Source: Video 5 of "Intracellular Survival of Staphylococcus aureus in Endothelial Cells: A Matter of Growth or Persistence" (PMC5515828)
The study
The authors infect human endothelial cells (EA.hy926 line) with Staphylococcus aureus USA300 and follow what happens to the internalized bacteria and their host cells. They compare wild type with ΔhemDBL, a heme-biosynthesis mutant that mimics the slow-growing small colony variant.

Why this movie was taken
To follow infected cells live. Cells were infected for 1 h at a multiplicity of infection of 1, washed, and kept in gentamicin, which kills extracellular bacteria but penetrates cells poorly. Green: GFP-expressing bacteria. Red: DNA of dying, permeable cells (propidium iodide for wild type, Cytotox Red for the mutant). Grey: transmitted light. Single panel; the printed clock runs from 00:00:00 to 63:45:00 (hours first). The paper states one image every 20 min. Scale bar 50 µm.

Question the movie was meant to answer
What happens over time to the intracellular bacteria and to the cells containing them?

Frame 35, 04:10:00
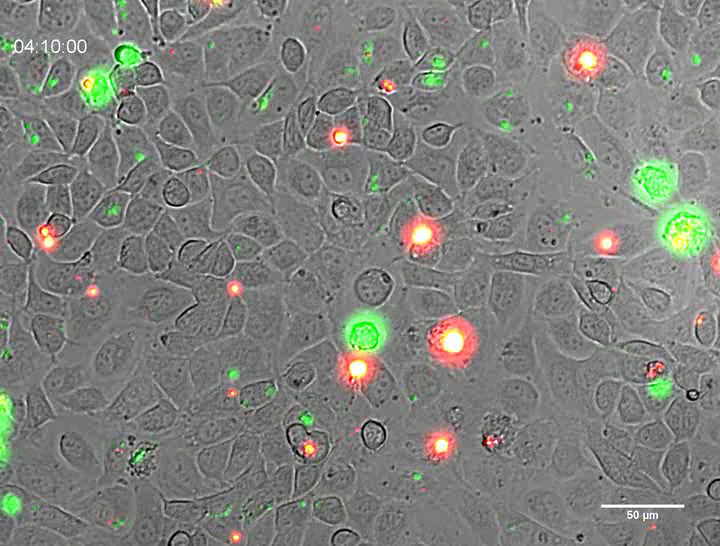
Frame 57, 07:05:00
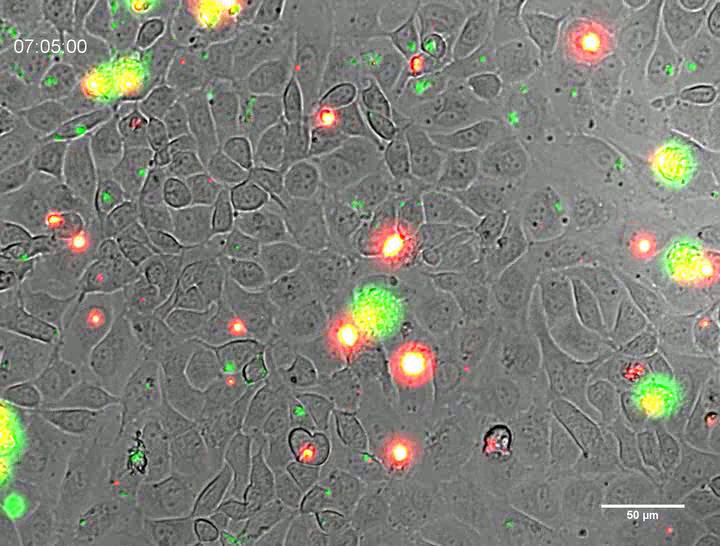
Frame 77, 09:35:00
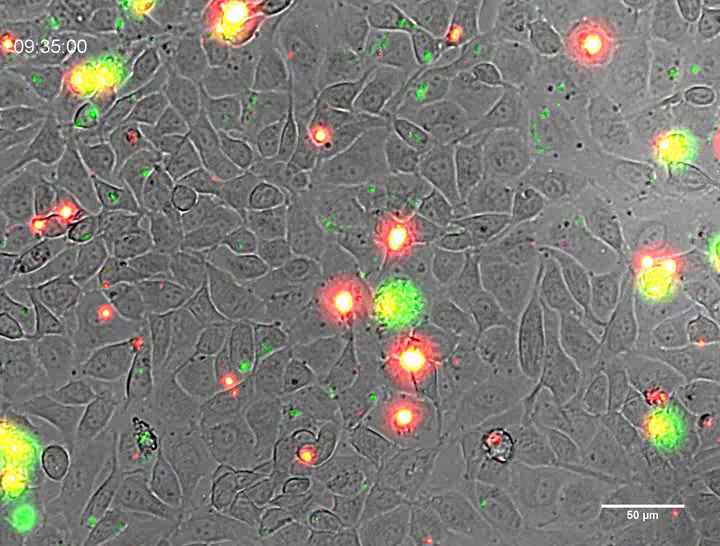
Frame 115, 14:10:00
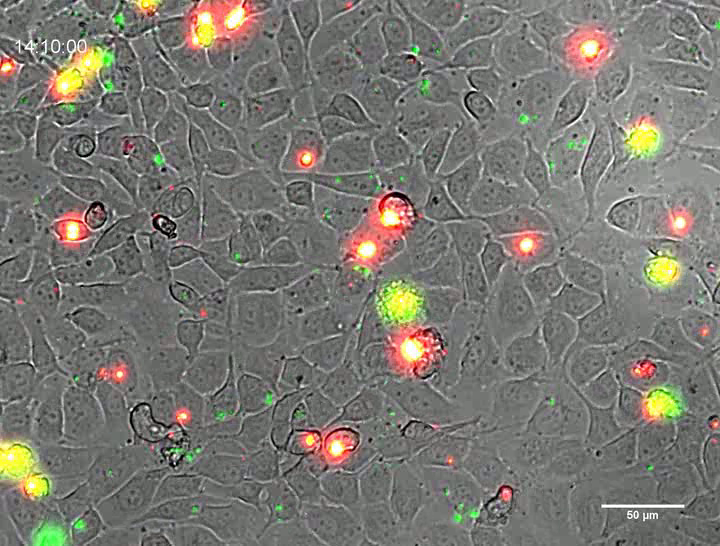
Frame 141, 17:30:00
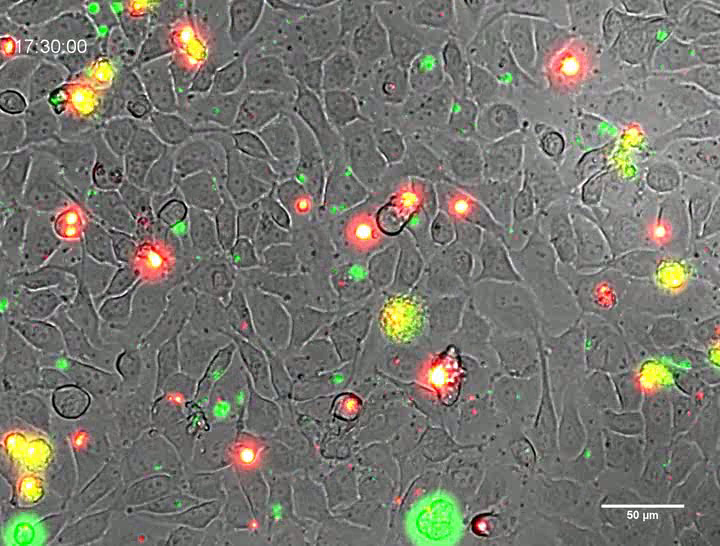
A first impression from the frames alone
Late hosts tend to tolerate large bacterial loads longer, as if the bacteria became less cytotoxic. First-wave and early second-wave hosts take up dye about 1-2 h after rounding. Later ones take about 5-6 h (lower left, upper left), the left-of-centre host stays dye-negative for about 13 h, and the mid-left host never rounds or stains. GFP doubling is also slow (about 2 h) in the left-of-centre host. Intracellular S. aureus is known to shift to slow-growing, low-toxin states, so a wild-type population may drift toward the mutant-like phenotype during this film. Caveats: slow cases necessarily appear late, the lower-left focus was already slow early, and the bottom-centre host was fast at about 15 h.

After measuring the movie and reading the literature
No clear slowing of death in late-infected cells
Of eight cells that filled with bacteria late in the film, five died within about three hours of filling and three lasted eleven hours or longer, but one of six early cells was also slow, so the film shows mixed fates and does not establish that the bacteria became less harmful.

The first reader proposed that loaded hosts late in the film tolerate their bacteria longer, and that wild-type S. aureus is drifting toward a less toxic state. That claim needs a comparison of early and late hosts that allows for undyed and unfinished cases. I ran it, and it found no difference: log-rank permutation p 0.67, 0.29 and 0.13 at three load thresholds. With 14 hosts in one field, this is failure to establish a trend, not proof of none. Growing toxin silence, the proposed cause, cannot be tested here at all.

The film is wild type: its 44:10 burst is printed in Figure 3A. It holds 154 images 25 min apart. Video1 and the crops are the same film, so there is no replicate and no mutant control.

What is seen: 5 of 6 early hosts took dye 0.8-1.7 h after reaching a matched area, and 5 of 8 late ones took 1.2-2.5 h. The difference (p=0.07) vanishes at a lower threshold and tends the other way at the lowest. One early host and three late ones were slow. The early one, green from the first frame, lasted about 10 h. Of the late ones, two lasted about 11 h and broke open near 44 h without ordinary nuclear staining; one compact ball stayed unstained for about 31 h, to the end. One in six against three in eight is not a distinguishable difference (p=0.58).

What favours the reader: at the highest threshold, onset and delay correlate (rho 0.57, p=0.04). Removing either of two late slow hosts gives p=0.13, though removing one late fast host strengthens it (p=0.01).

Growth does not slow generally: late fast hosts filled from 300 to 900 px in 0.4-1.2 h, early ones in 1.2-3.8 h, though early hosts often began with several bacteria. The left-of-centre colony is slow, as claimed: a faint dot for about 22 h, then doubling in about 2 h and later more slowly.

My reading, inferred, is that colonies differ in lag, growth and confinement, and slow ones remain after quick ones kill their hosts. The source reports co-existing fates and suggests selection of slow growers; its Figure 4A shows very few small colony variants to day 3. Figures 1 and 5 are colony counts and do not address timing. The nearest paper opened, PMC12478902, already describes variable delays and constrained or arrested colonies; PMC9684519 describes isolates that replicate strongly yet kill late.

Confinement or slow gentamicin entry could explain the slow hosts. Toxin-promoter and vacuole-escape reporters, with many more hosts, would decide.

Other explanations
1. Drift to low-toxin or small-colony-variant-like bacteria within 64 h (about 8%). FOR: 3/8 late slow hosts, rho 0.57 at 700 px. AGAINST: 5/8 late hosts died within about 2.5 h of load; late fast hosts grow no slower; Figure 4A. A reversible toxin shift with normal colony size is untested: no reporter, no recovery of late bacteria, no mutant film.
2. Slow hosts contain vacuole-confined or stalled colonies regardless of clock time (about 50% as cause of the slow class; compatible with the best explanation). FOR: compact round colonies; PMC12478902 links constrained circular, arrested phases to suggested vacuolar location under ciprofloxacin. AGAINST: no membrane marker; source reports <5% of bacteria in visible vacuoles.
3. Slow gentamicin entry (about 10%). FOR: 50 ug/ml throughout. AGAINST: late fast hosts fill quickly; no drug-free film.
4. Measurement effects (contribute, about 30%): GFP saturation, area as load proxy, red neighbours, several bacteria at the start in early hosts, early rounding in the upper-left host.
5. Dye failure in the left-of-centre host (about 15% for that host). AGAINST: outline intact until it burst within one 25 min step.

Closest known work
Nearest: PMC12478902 (opened, passages): single-host dynamics in osteoblasts; variable delays, irregular or constrained-circular colonies, arrested phases, fast phases of 3-5 h ending in lysis. Differs: 24 h, hourly, other strains.
PMC9684519 (opened, passages): 191 isolates in four cell types including EA.hy926, to 48 h; includes a cluster with very high replication but delayed host death, and a USA300 time-lapse. Differs: compares isolates, not early and late hosts of one strain.
PMC5515828 (source, opened): fates and selection of slow growers.
PMC8443034 (opened, passages): loss of staphopain A delays host death and prolongs replication; a mutant.
PMC4414502 (opened, passages): SigB-dependent switch with agr/sarA silencing; variants at day 7.
PMC10259494 (opened, passages): dye-uptake kinetics across 387 isolates.
PMC7198484: search result only.
Left as new: only a per-host delay-versus-onset count in one wild-type film, and it is not a robust positive.

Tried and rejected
Rounding-to-dye as main measure: upper-left host was round before loading, top-centre host rounds only at collapse. Automated red fraction alone: contaminated by neighbours, so checked in red-only strips. Early doubling times from integrated GFP: merging dots give impossible values (0.33 h), replaced by 300-900 px time; GFP doubling kept only for the Video 2 crop. Videos 1-4 as replicates: same film. My first wording, that most late cells die about as fast as early ones: narrowed to 5 of 8 after recount. Not possible here: toxin reporter, colony recovery, mutant film, replicate field.

